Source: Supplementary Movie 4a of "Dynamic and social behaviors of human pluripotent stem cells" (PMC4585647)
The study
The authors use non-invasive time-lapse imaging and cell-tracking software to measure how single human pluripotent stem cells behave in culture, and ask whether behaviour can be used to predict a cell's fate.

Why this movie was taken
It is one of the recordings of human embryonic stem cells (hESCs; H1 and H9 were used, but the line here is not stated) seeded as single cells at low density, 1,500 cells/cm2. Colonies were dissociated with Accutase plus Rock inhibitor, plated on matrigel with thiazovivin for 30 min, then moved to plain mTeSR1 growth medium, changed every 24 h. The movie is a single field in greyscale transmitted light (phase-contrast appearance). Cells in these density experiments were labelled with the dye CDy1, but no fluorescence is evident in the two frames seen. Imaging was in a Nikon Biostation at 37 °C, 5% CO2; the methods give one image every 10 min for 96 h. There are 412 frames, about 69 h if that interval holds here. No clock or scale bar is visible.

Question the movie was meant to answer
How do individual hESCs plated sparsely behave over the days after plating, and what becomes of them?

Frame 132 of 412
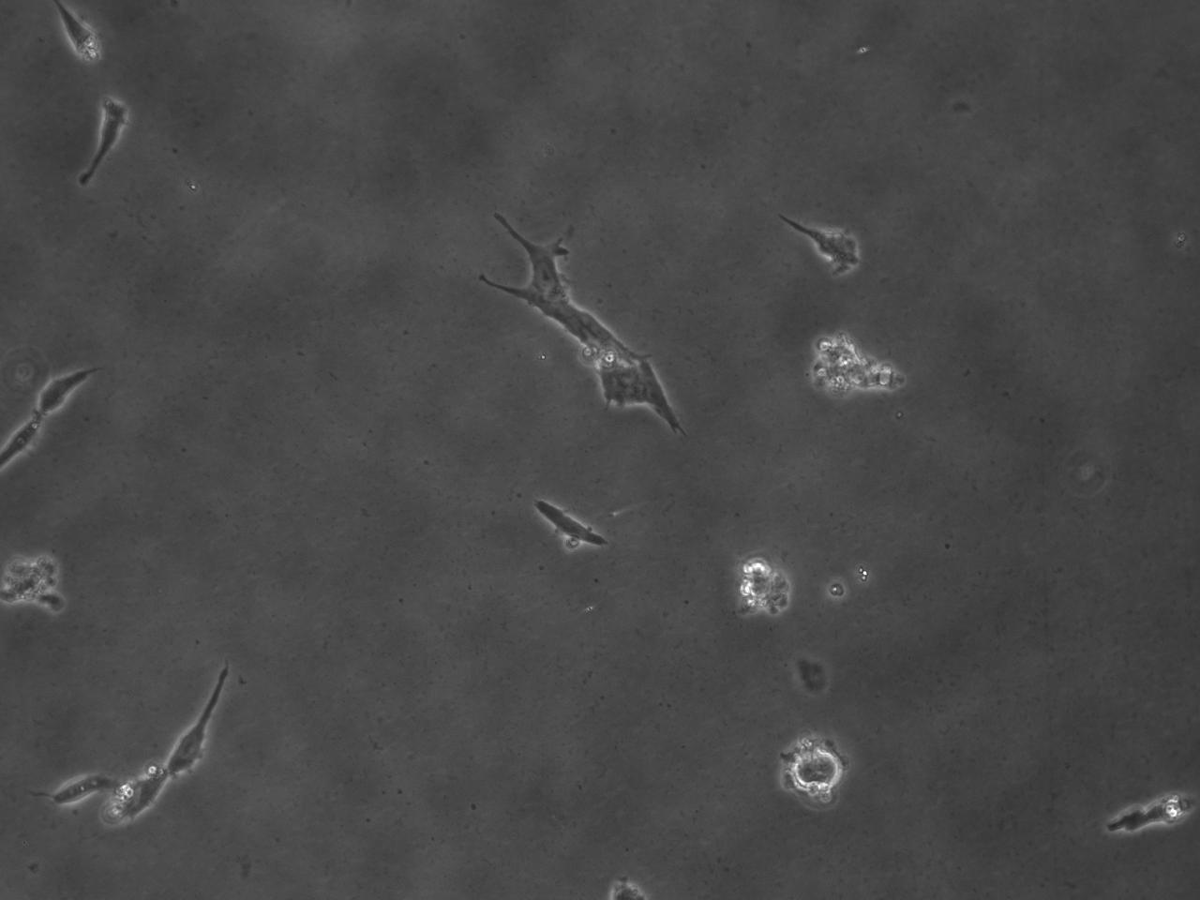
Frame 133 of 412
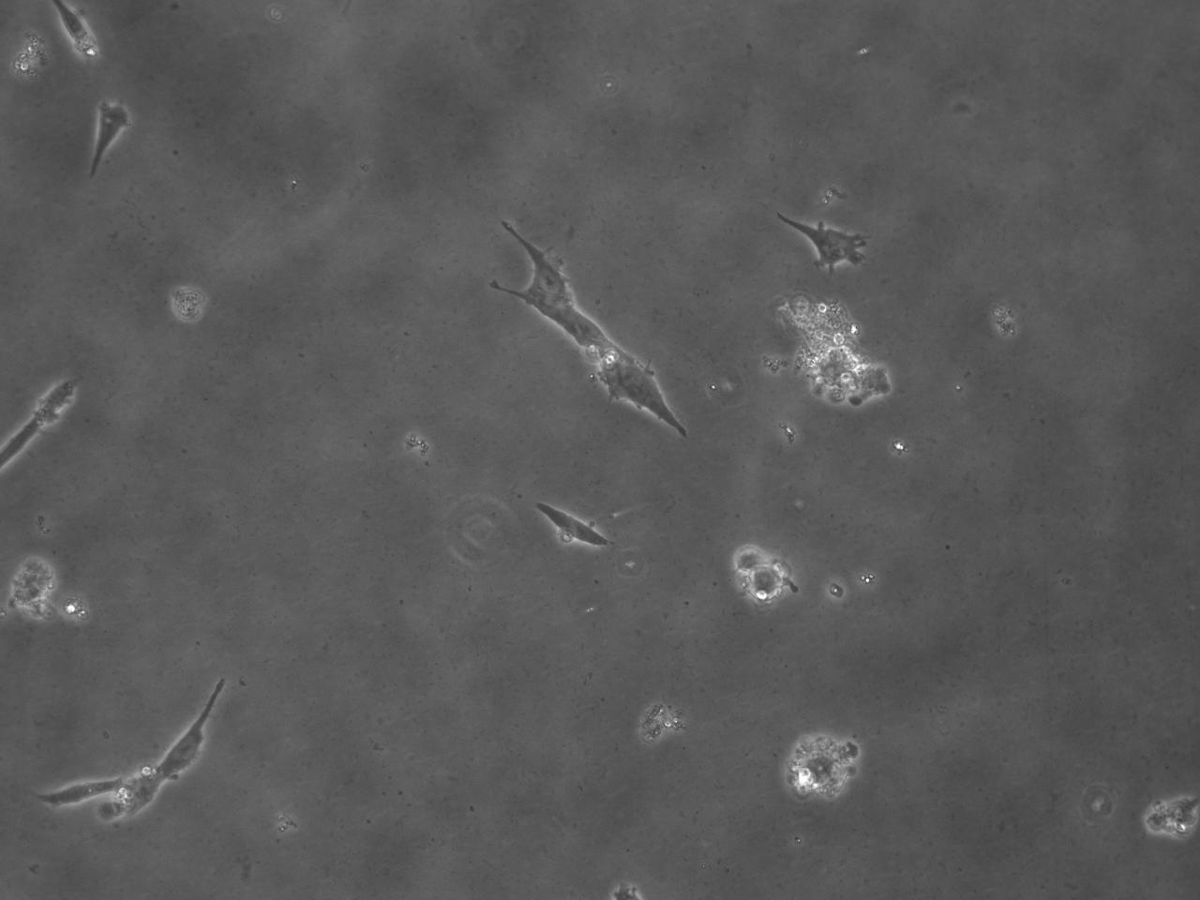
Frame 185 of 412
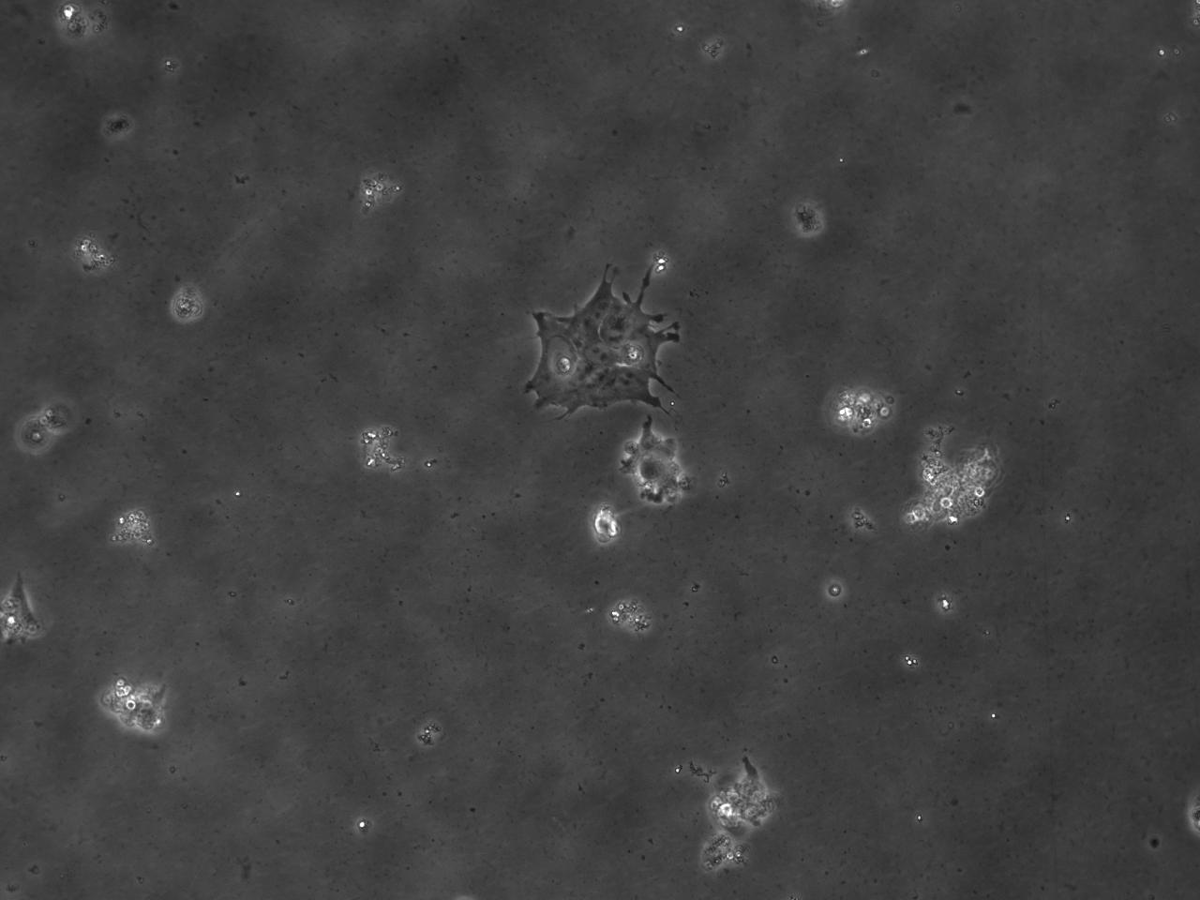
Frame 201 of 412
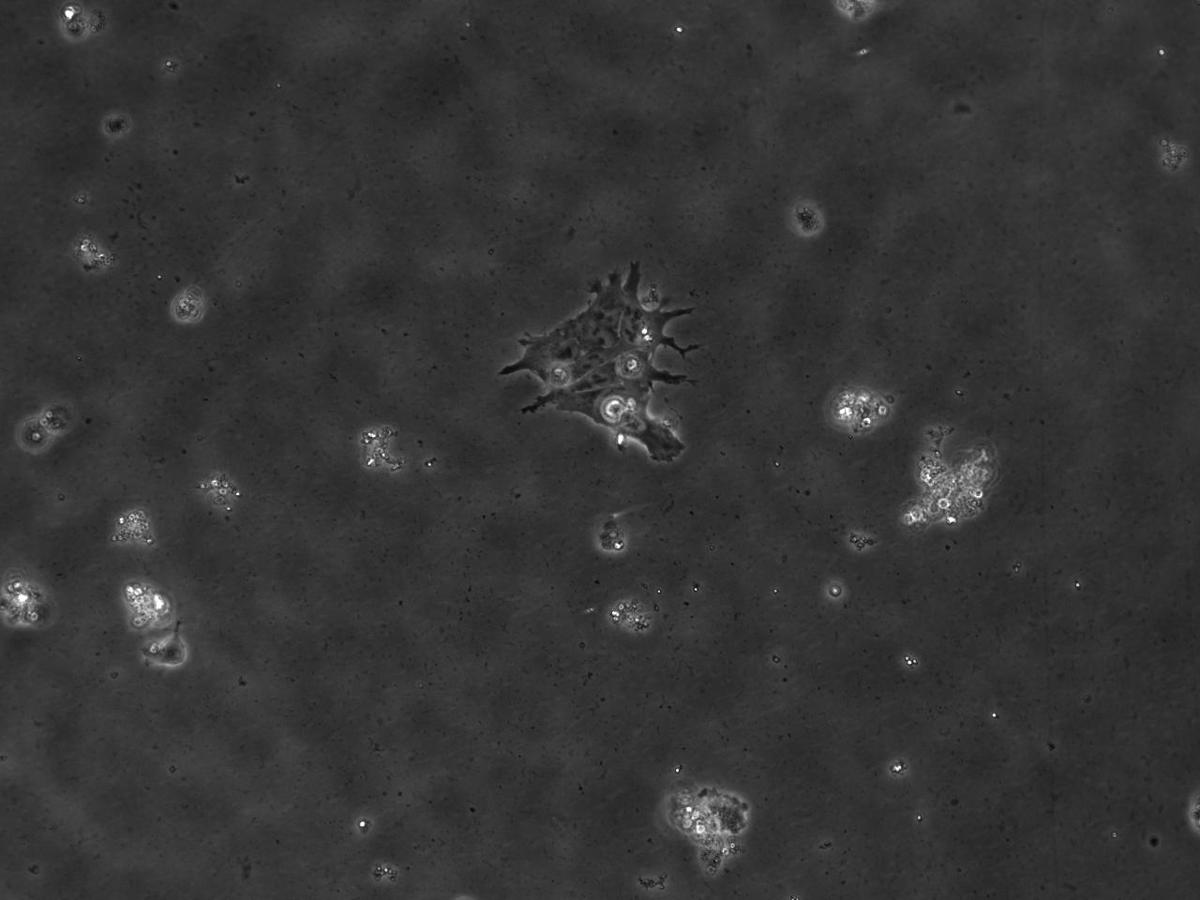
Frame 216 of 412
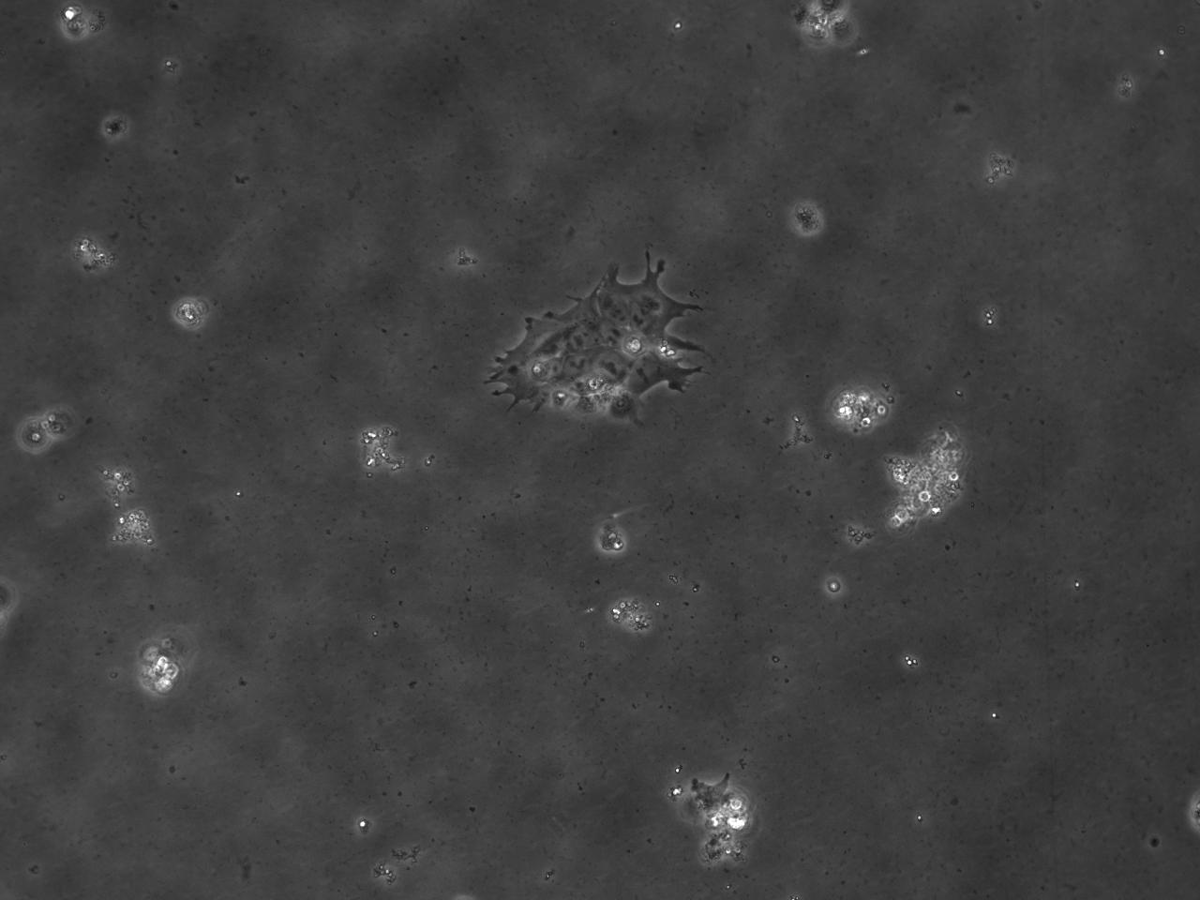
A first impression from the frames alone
A blebbing, dying-looking cell mass travels to the colony, touches it, leaves, returns and is incorporated. Seen: the mass is ringed by lobes at frames 133-141, compact and spherical near 153, touches the colony's tail near 165, is separate at 177-188, joins the lower edge by 200-201 and is drawn into the outline by 212-216. Known: dissociated hESCs bleb through actomyosin hyperactivation, and blebbing can drive amoeboid movement in other cells. Inference: blebbing here may be a reversible motile state from which colony contact can rescue a cell. The failed first contact suggests that a change in contact site or cell state matters. Attraction is not shown by one path.

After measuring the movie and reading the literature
One blebbing stem-cell clump joins a colony
One of seven clumps of human embryonic stem cells that rounded and bubbled after a medium change crept to a nearby colony, flattened and became part of it, while none of the other six recovered lastingly; the authors' own tracking movie already labels this clump as colony-joining, and clumps in two other movies recovered without touching a colony.

What would settle the claim is missing: there is no caspase readout, no E-cadherin or myosin perturbation, and only one blebbing mass reached the colony. Cause and mechanism are untested.

What is seen is real but smaller than described. A small multi-process cell or cluster lies below and right of the colony until frame 131. At 131-132 the medium is exchanged (frame correlation 0.40, median 0.84). The object, already contracting, becomes a ball ringed with blebs. It jitters in place until about 153, then closes on the colony: the edge gap falls from 102 px at 150 to 21 at 156 and 1 at 162. In the frames sampled up to 189 the two stay within about 12 px, so the departure and return are mostly a narrow, changing gap, partly from the colony's own tail shortening. Firm contact starts at 190; by 194-197 the cell is flat, and by 208-216 it is inside the colony.

This object was very probably alive. It keeps the stem-cell dye in Figure 1a, extends processes before contact and remains in the colony. The authors mark it 'Type2', their colony-joining class, in movie 4b. The joining is therefore in the paper; the blebbing is not mentioned.

Most masses did worse. Of seven followed after the wash, one joined the colony and lasted. Of the other six, two re-spread for a while and rounded again, and four became static, became flat ghosts or never spread. One of one against none of six fits a benefit of contact but does not establish it (exact p = 0.14, masses chosen by eye).

Colony contact is not necessary for recovery. The same object rounded at 105-108 and re-spread by 110-124 alone. Clusters in both other fields opened, movies 3a and 6, rounded and re-spread without a colony. In movie 6 this follows the stamp 'Stimulation' at frames 136-140, and in movie 3a it starts close to 24 h (a check clock); that both are medium exchanges is inference. Those clusters had contacts among their own cells. No second case of joining was seen.

Attraction is not shown. Movement is directed only over the last 100 px, and the paper already reports a bias toward neighbours at this density (Fig. 3g, V p 0.0025). Reversible blebbing followed by survival is published for freshly plated hESC (PMC6414319), as is the benefit of contact (PMC4110749). What remains new is one filmed case, later after plating, in which a blebbing cluster ends in a colony.

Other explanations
1. Colony contact was necessary to save this mass: about 0.12. For: flattening 4-7 frames after contact; 0 of 6 uncontacted masses lasted. Against: processes before contact; colony-independent recovery of the same object and of clusters in 2 of 2 other fields.
2. Apoptotic mass or debris swept up or engulfed: about 0.03. Against: CDy1 kept, active processes, nucleated flat area afterwards; stationary debris nearby did not move.
3. Amoeboid, colony-directed motility of a blebbing cell: cannot tell, about 0.2. One path, directed only in 153-166, when the colony's tail also pointed at it. At 10 min no leading bleb is resolved.
4. Identity swap at the wash: under 0.03. Position is continuous and CMT keeps one track.
5. 'Failed first contact implies a change of site or state': not supported; separation at most about 12 px in sampled frames.
6. Blebbing here mostly precedes death: true for the majority in this field (6 of 7 not lastingly recovered), so the reversible reading must not be extended beyond the recovered objects.

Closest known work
Nearest: PMC4585647 (source, opened): same cell and same joining, labelled Type 2; no mention of blebbing or recovery.
PMC6414319 (opened at passages): hESC on Matrigel in mTeSR in a BioStation show dynamic blebbing distinct from apoptotic blebbing; cells stop blebbing, attach and survive. Same: reversible blebbing in live hESC. Differs: first 100-240 min after plating, recovery through substrate adhesion, no colony joining.
PMC4110749 (opened at passages): direct contact, rather than diffusible factors, improves survival and division of normal hESC. Differs: no blebbing cell followed into a colony in the passages read.
PMC5428844 (opened at passages): hESC beyond about 150 um move as a random walk; closer cells move in a directed way.
PMC7588466 (abstract in search only): E-cadherin focuses blebs in zebrafish germ cells; a lead only.
Left as new: one filmed case of an already attached hESC cluster that blebs at 22-31 h and then joins a colony, plus re-spreading in two other fields.

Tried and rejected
A first automatic tracker jumped to stationary debris after 153 and was replaced by marker-split segmentation with hand-placed anchors. The bright-fraction readout and the movie 6 area readout failed to follow shape changes visible by eye and are not used. The V statistic for 153-166 (2.92) is not a test: one path, window chosen afterwards. The six comparison masses were picked and scored by eye; identities of the lower-left and left-edge masses are uncertain at 190-206, where they come close. Scale: movie 6's 10 um bar is about 9 px at 640 px width; if this field is the same 10x field, 128 px is about 75 um (inference).

